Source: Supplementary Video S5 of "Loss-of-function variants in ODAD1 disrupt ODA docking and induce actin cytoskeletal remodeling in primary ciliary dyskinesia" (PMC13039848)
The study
The authors study people with primary ciliary dyskinesia (PCD), an inherited disorder of motile cilia, who carry variants in ODAD1, a gene for a component of the complex that docks outer dynein arms on the ciliary axoneme. They examine patient nasal cells, cultures grown from them, and organoids.

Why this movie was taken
It is one of nine high-speed recordings (S1 a healthy control, S2–S9 patients) of freshly isolated nasal epithelial cells. PCD-4 is homozygous for the splice-site variant c.-41-2A>C. Cells were brushed from the nose, placed in M199 medium in a glass-bottom dish and filmed within 3 h at 37 °C, untreated. Single panel, grey-scale transmitted light (differential interference contrast, 60× oil objective); no fluorescent markers. Nasal samples may also contain mucus and debris. The methods give 255 frames per second for recording; the playback rate and real time between frames of this file are not stated. A white scale bar is at lower right; its length is not given.

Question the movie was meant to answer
Do the cilia on this patient's nasal cells move, and if so, with what pattern and how fast?

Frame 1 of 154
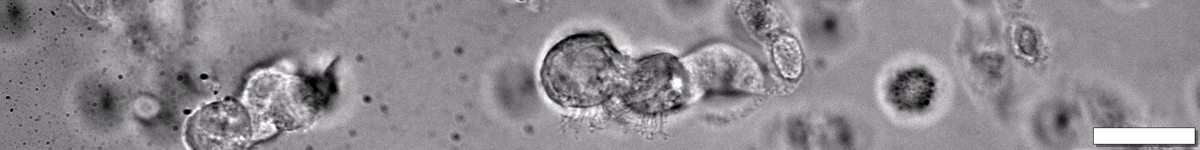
Ciliated cells brushed from this patient's nose have come away as small clumps, and at least one clump still carries its motile cilia. Two rounded cells joined at mid-field bear a fringe of fine hairs along one shared side, their apical surface. They have probably rounded up after losing their neighbours and basement membrane. Single cells and out-of-focus material lie around them. The dark, pointed mass on the other clump could be mucus, debris or matted cilia; one frame cannot tell.

In healthy airway, each cilium bends because dynein motors slide neighbouring microtubule doublets in its axoneme. Outer dynein arms supply much of the power and set beat frequency, while inner arms mainly shape the bend. ODAD1 belongs to the complex that docks outer arms on the doublets. In other ODAD1 patients, its loss removes outer arms and leaves cilia immotile or barely moving, so mucus is not cleared. The homozygous splice-site variant here may spare some normal transcript, so residual beating is possible.

The fringe shows that these cells built cilia and extended them from the surface, consistent with a docking defect that spares assembly. Whether the cilia beat, and how, cannot be read from a still.

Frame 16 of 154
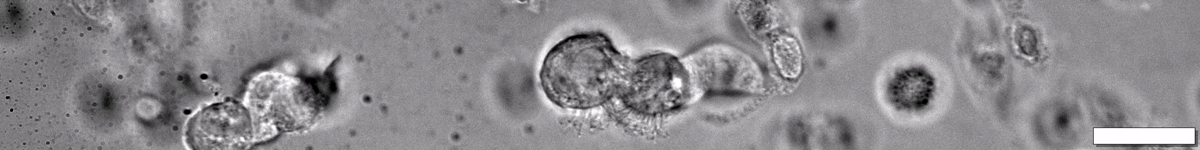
The cilia on both cells of the joined pair are moving. The cell bodies barely shift while the two fringes rearrange from one frame to the next, by similar amounts. On the smaller cell the shafts stay upright and their ends turn to one side and back; on the larger cell whole shafts change slant, some hanging straight out by frames 13–16. Neighbouring hairs point different ways and no wave passes along either fringe. Dynein motors are therefore probably still sliding doublets. Inner arms, or a few outer arms docked by residual ODAD1, could supply this force, but the movie cannot separate them.

The other clump drifts slightly as one body. The streaks on the cell next to the dark mass move with it, so nothing shows cilia beating there, and the mass could still be mucus, debris or still cilia.

The fixed dark specks do not share the faint shaking of the cells, so they probably lie on the optics and cannot report flow. Without the true frame interval, beat frequency cannot be calculated.

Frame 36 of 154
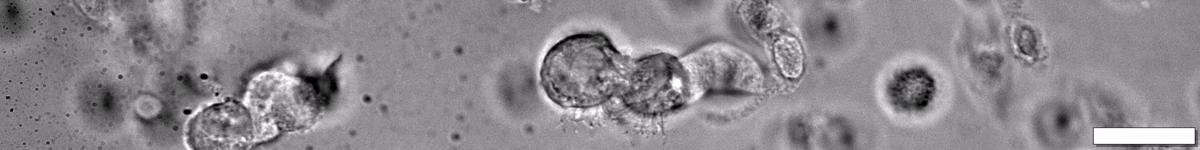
Both cells of the joined pair keep their cilia moving, so the motility is sustained rather than a single twitch. On the smaller cell the ends of the most exposed cilia are turned aside through about frame 23, straighten by 24–28, turn out briefly near 31 and straighten again by 33–36. On the larger cell shafts stand outward around frames 16–20 and lie lower, some nearly along the surface, by 25–33. Neighbouring cilia still point different ways and no wave crosses either fringe. Weak coordination fits a low-powered stroke, since in healthy epithelium cilia entrain one another largely through the fluid they drive, but cell rounding after brushing could also disorder them.

The paler cell attached beside the pair keeps its dark lower edge at the same length and nearly the same angle, so there is no sign of cilia moving there.

No freely suspended particle lies close enough to the fringes to test whether they move fluid.

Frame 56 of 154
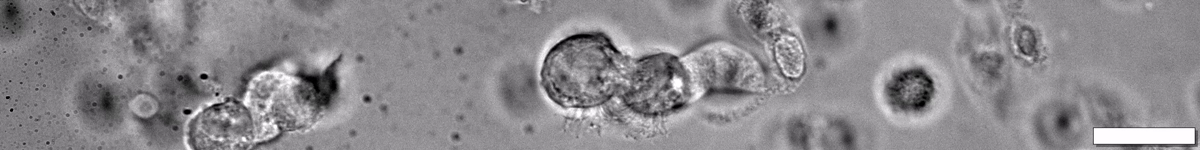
The cilia on the joined pair keep beating, and over this stretch the movement neither builds nor fades on either cell. The smaller cell's exposed cilia bend their ends outward around frames 38–41, straighten near 44, bend less clearly at 46–49 and stand long and straight around 53. The larger cell's cilia stand out at 37–39, lie low at 42–48 and stand out again, several in parallel, from about 50. Bending of this size, sustained on both cells, is best explained by ATP-driven dynein, although some hairs may be pushed by beating neighbours rather than active themselves.

The dark edge of the paler attached cell does not change length, so cilia beating across its face are unlikely.

The separate round granular cell wanders slightly but keeps its granules in place and shows no ciliary stroke. A small ring-shaped particle beside the other clump shifts by about a tenth of its width, consistent with Brownian motion, and is too far from the fringes to report their flow.

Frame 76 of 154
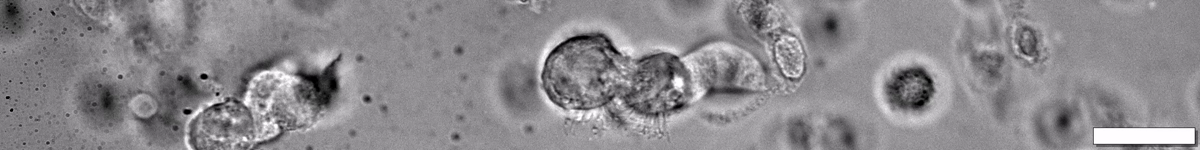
The cilia on the smaller cell of the joined pair now alternate between two postures, which suggests a recurring stroke rather than random jostling. Their ends turn sideways around frames 62–65, the shafts hang straighter at 66–69, the ends turn out again at 70–72 and are straighter by 75–77. A return like this fits dynein bending the axoneme and then reversing. It makes purely passive motion less likely for this group, though not for every hair. The larger cell's cilia move just as much, but they change slant without an obvious return, so the two cells differ in rhythm rather than in the amount of motion. The file could alias a faster beat, so I would not read a frequency from it.

The dark edge of the paler attached cell stays the same length.

The ring-shaped particle jitters without net displacement. It sits beyond the other clump, so this says little about flow at the fringes.

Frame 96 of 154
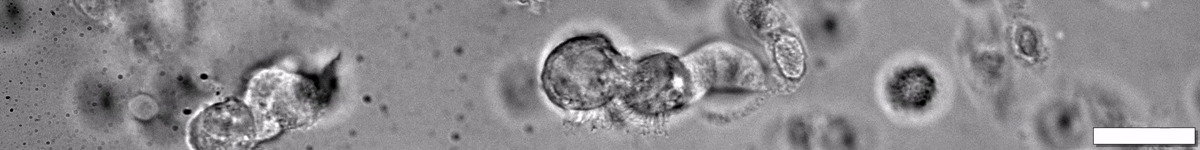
The smaller cell of the joined pair keeps driving its cilia through the same cycle, now repeated enough that a recurring dynein-powered stroke is the best reading. The ends turn sideways at frames 80–83, straighten at 85–87, turn out again at 89–92 and are straight by 93–96. The bend stays mostly in the outer shaft, which tips by very roughly 45° while the bases hold, so the cilium flexes near its end instead of sweeping from its base. The larger cell's cilia move by a similar amount, but nearer the cell surface and without the same regular return. Some stand out in parallel at 80–82 and rearrange over the next few frames.

The separate round cell holds its granules in a fixed pattern, so stage vibration or focus change cannot explain the ciliary movement.

Beneath the paler attached cell, a fine granular arc stays about a cilium's length from the dark edge. The edge may therefore be that cell's apical surface and the arc its ciliary tips, though a mucus strand would look similar. The arc shows no stroke, so if these are cilia they are not visibly beating.

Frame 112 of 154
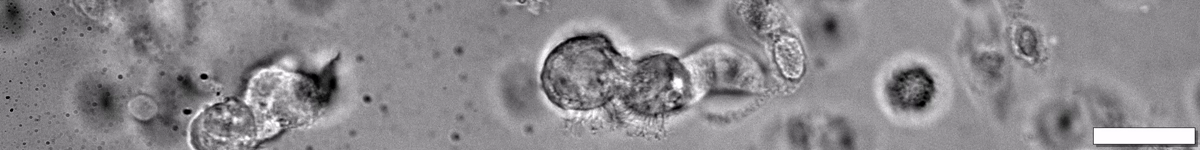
The smaller cell of the joined pair is cycling its cilia with a loose rhythm. The shafts are straight at frame 96, the ends turn out around 99–101, straighten briefly near 103, turn out again at 104–110 and are straight by 111–112. Together with the earlier turns near 71, 81 and 90, this gives a return about every 8–10 frames. Such recurrence supports dynein activity that switches between bending directions, so this cell's axonemes can still oscillate. At a true 255 frames per second this would be roughly 30 Hz, about twice the 15.6 Hz reported for healthy cultured nasal cilia (PMC8835943). The file may therefore have been resampled, and I would not quote a rate.

The larger cell's cilia keep moving by a comparable amount but show no such rhythm. The paler attached cell's dark edge only thins slightly, with no beating motion, which favours a fixed cell edge that is slowly tilting or changing focus. The ring-shaped particle only jitters; nothing near the fringes reports flow.

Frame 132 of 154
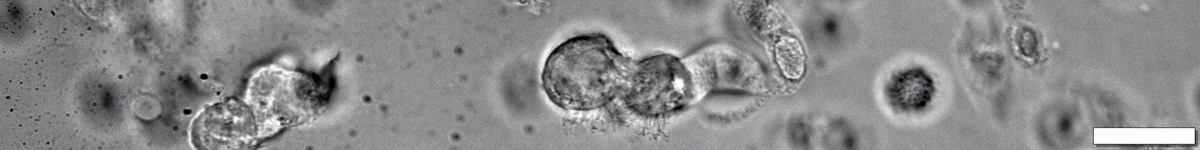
The smaller cell of the joined pair keeps its cilia in the same recurring stroke, so its dyneins show no sign of running down. The ends turn out around frames 114–116, the shafts straighten at 117–120, the ends turn out again at 121–123, straighten near 125 and are turned out once more by 127–132. The bases hold and most of the change is in the outer shaft. These returns are about 7–10 frames apart, so the loose rhythm continues with variable spacing, as expected of an oscillator that is noisy or incompletely sampled.

The larger cell's cilia move by a similar amount without a clear cycle. The paler attached cell shows no beating at its dark edge, further support for a static cell margin.

The ring-shaped particle moves toward the other clump by less than a tenth of its width, while small debris elsewhere in the field wanders in unrelated directions. This fits Brownian motion better than a shared current, but none of it lies close to the fringes. The other clump itself has slowly turned by a few hundredths of a cell width, passively as a unit.

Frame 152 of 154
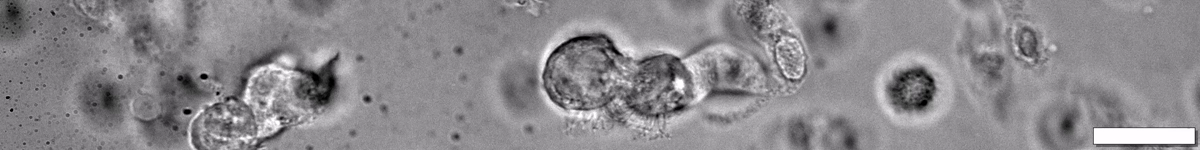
The smaller cell of the joined pair is still moving its cilia near the end of the recording, so its stroke has lasted throughout. The ends remain turned out to about frame 134, the shafts are straighter at 135–139, the ends turn out again at 141–143, the shafts straighten at 145–147 and the ends are partly turned out by 149–152. The bases hold, and no wave spreads along the row. The returns are still about 8–10 frames apart, with the bend varying in size. The larger cell's cilia are about equally active, without an obvious cycle.

The ring-shaped particle hardly moves sideways and loses contrast, probably by moving in depth, which fits Brownian motion.

Both cells therefore retain poorly coordinated ciliary motion; whether it moves fluid cannot be judged here, because no free particle lies beside the fringes. That fits partial loss of outer-arm power, perhaps with some ODAD1 remaining, but the movie cannot show which arms are present or give a beat frequency.

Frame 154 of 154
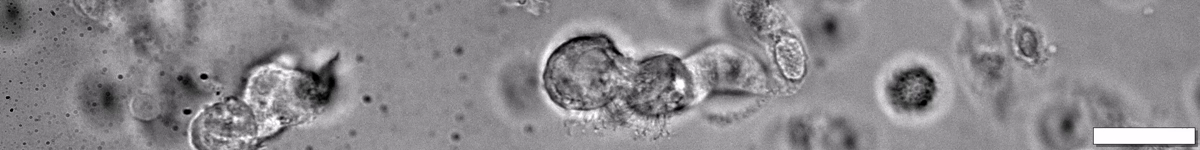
Both cells of the joined pair are still moving their cilia as the recording ends. On the smaller cell the end of the outermost cilium is less turned out by 153–154 than at 152, while neighbouring tips rearrange and the bases stay put. The larger cell's fringe changes by a similar amount. So short an interval shows only part of a stroke, but it fits the motion seen throughout.

The paler attached cell keeps its outline and dark lower edge, and nothing beats there. No free particle near the fringes tests for flow.

The final frames therefore add continuity rather than a new behaviour. Some dynein activity probably persists in both cells, but my link to partial outer-arm loss rests on the genotype and other ODAD1 work; disordered motion alone could also reflect damage from brushing.

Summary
Nasal cilia bend when dynein motors slide neighbouring axonemal doublets. Outer arms supply much of the power, and the ODAD1-containing complex docks them. This patient's brushed cells built cilia, and cilia on both cells of the joined pair move from the first frames to the last, by similar amounts. On the smaller cell the exposed cilia alternate between straighter shafts (for example frames 66–69, 85–87, 93–96, 111–113, 117–120, 145–147) and ends turned aside (70–72, 80–83, 89–92, 104–110, 114–116, 121–123, 141–143). These turns return loosely every 8–10 frames or so, with variable spacing. The bases hold and most bending is in the outer shaft. On the larger cell, shafts change slant nearer the cell surface, without a clear cycle. No wave crosses either fringe. The paler attached cell's dark edge and the other clump show no beating; both clumps only drift slightly. Fluid transport is untested: the fixed specks are probably on the optics, and the few free particles wander randomly away from the fringes. Weakened outer-arm power with residual dynein activity is a plausible cause, inferred from genotype and other work.

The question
The movie answers this partly. The cilia do move, on both visible fringes, while the cell bodies and the separate granular cell keep their internal patterns. The pattern is poorly coordinated: a recurring bend of the outer shaft on the smaller cell, clearest at frames 70–123, and irregular changes of slant on the larger. Passive bending of some individual hairs remains possible. How fast they beat is not answered. A return every 8–10 frames would be roughly 25–32 Hz at 255 frames per second, well above the 15.6 Hz of healthy cultured nasal cilia or the 6.1 Hz of a mild ODAD1 splice-variant patient (PMC8835943). The file may therefore be resampled, and a faster beat could be aliased. With two small fringes in view, the movie cannot represent all the patient's cells, and it cannot separate a dynein defect from brushing damage.

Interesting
1. The two joined cells move equally but only the smaller has a recurring rhythm. Residual ODAD1 or outer arms might vary between cells, but injury, maturity or viewing angle could do the same. I am fairly sure of the difference, not of its cause. Film many cells at a known frame rate, then stain the same cells for ODAD1 and DNAH5.

2. Bending on the smaller cell is concentrated in the outer shaft. In another splice-variant patient, residual ODAD1 lay mainly near the base (PMC8835943), which would not simply predict this; inner arms might power the outer bend, or the shafts might be stiff below it. Tilt or focus near the base could mimic it, and the larger cell moves nearer its surface. Confidence is low to moderate. Trace single cilia in side view, and map proximal and distal dynein markers.

3. The granular arc about a cilium's length below the paler cell's edge could be the tips of cilia that do not beat, beside two cells whose cilia do; it could also be mucus, as could the dark mass on the other clump. Confidence is low. Stain acetylated tubulin and mucins, and film before and after gentle mucus removal.

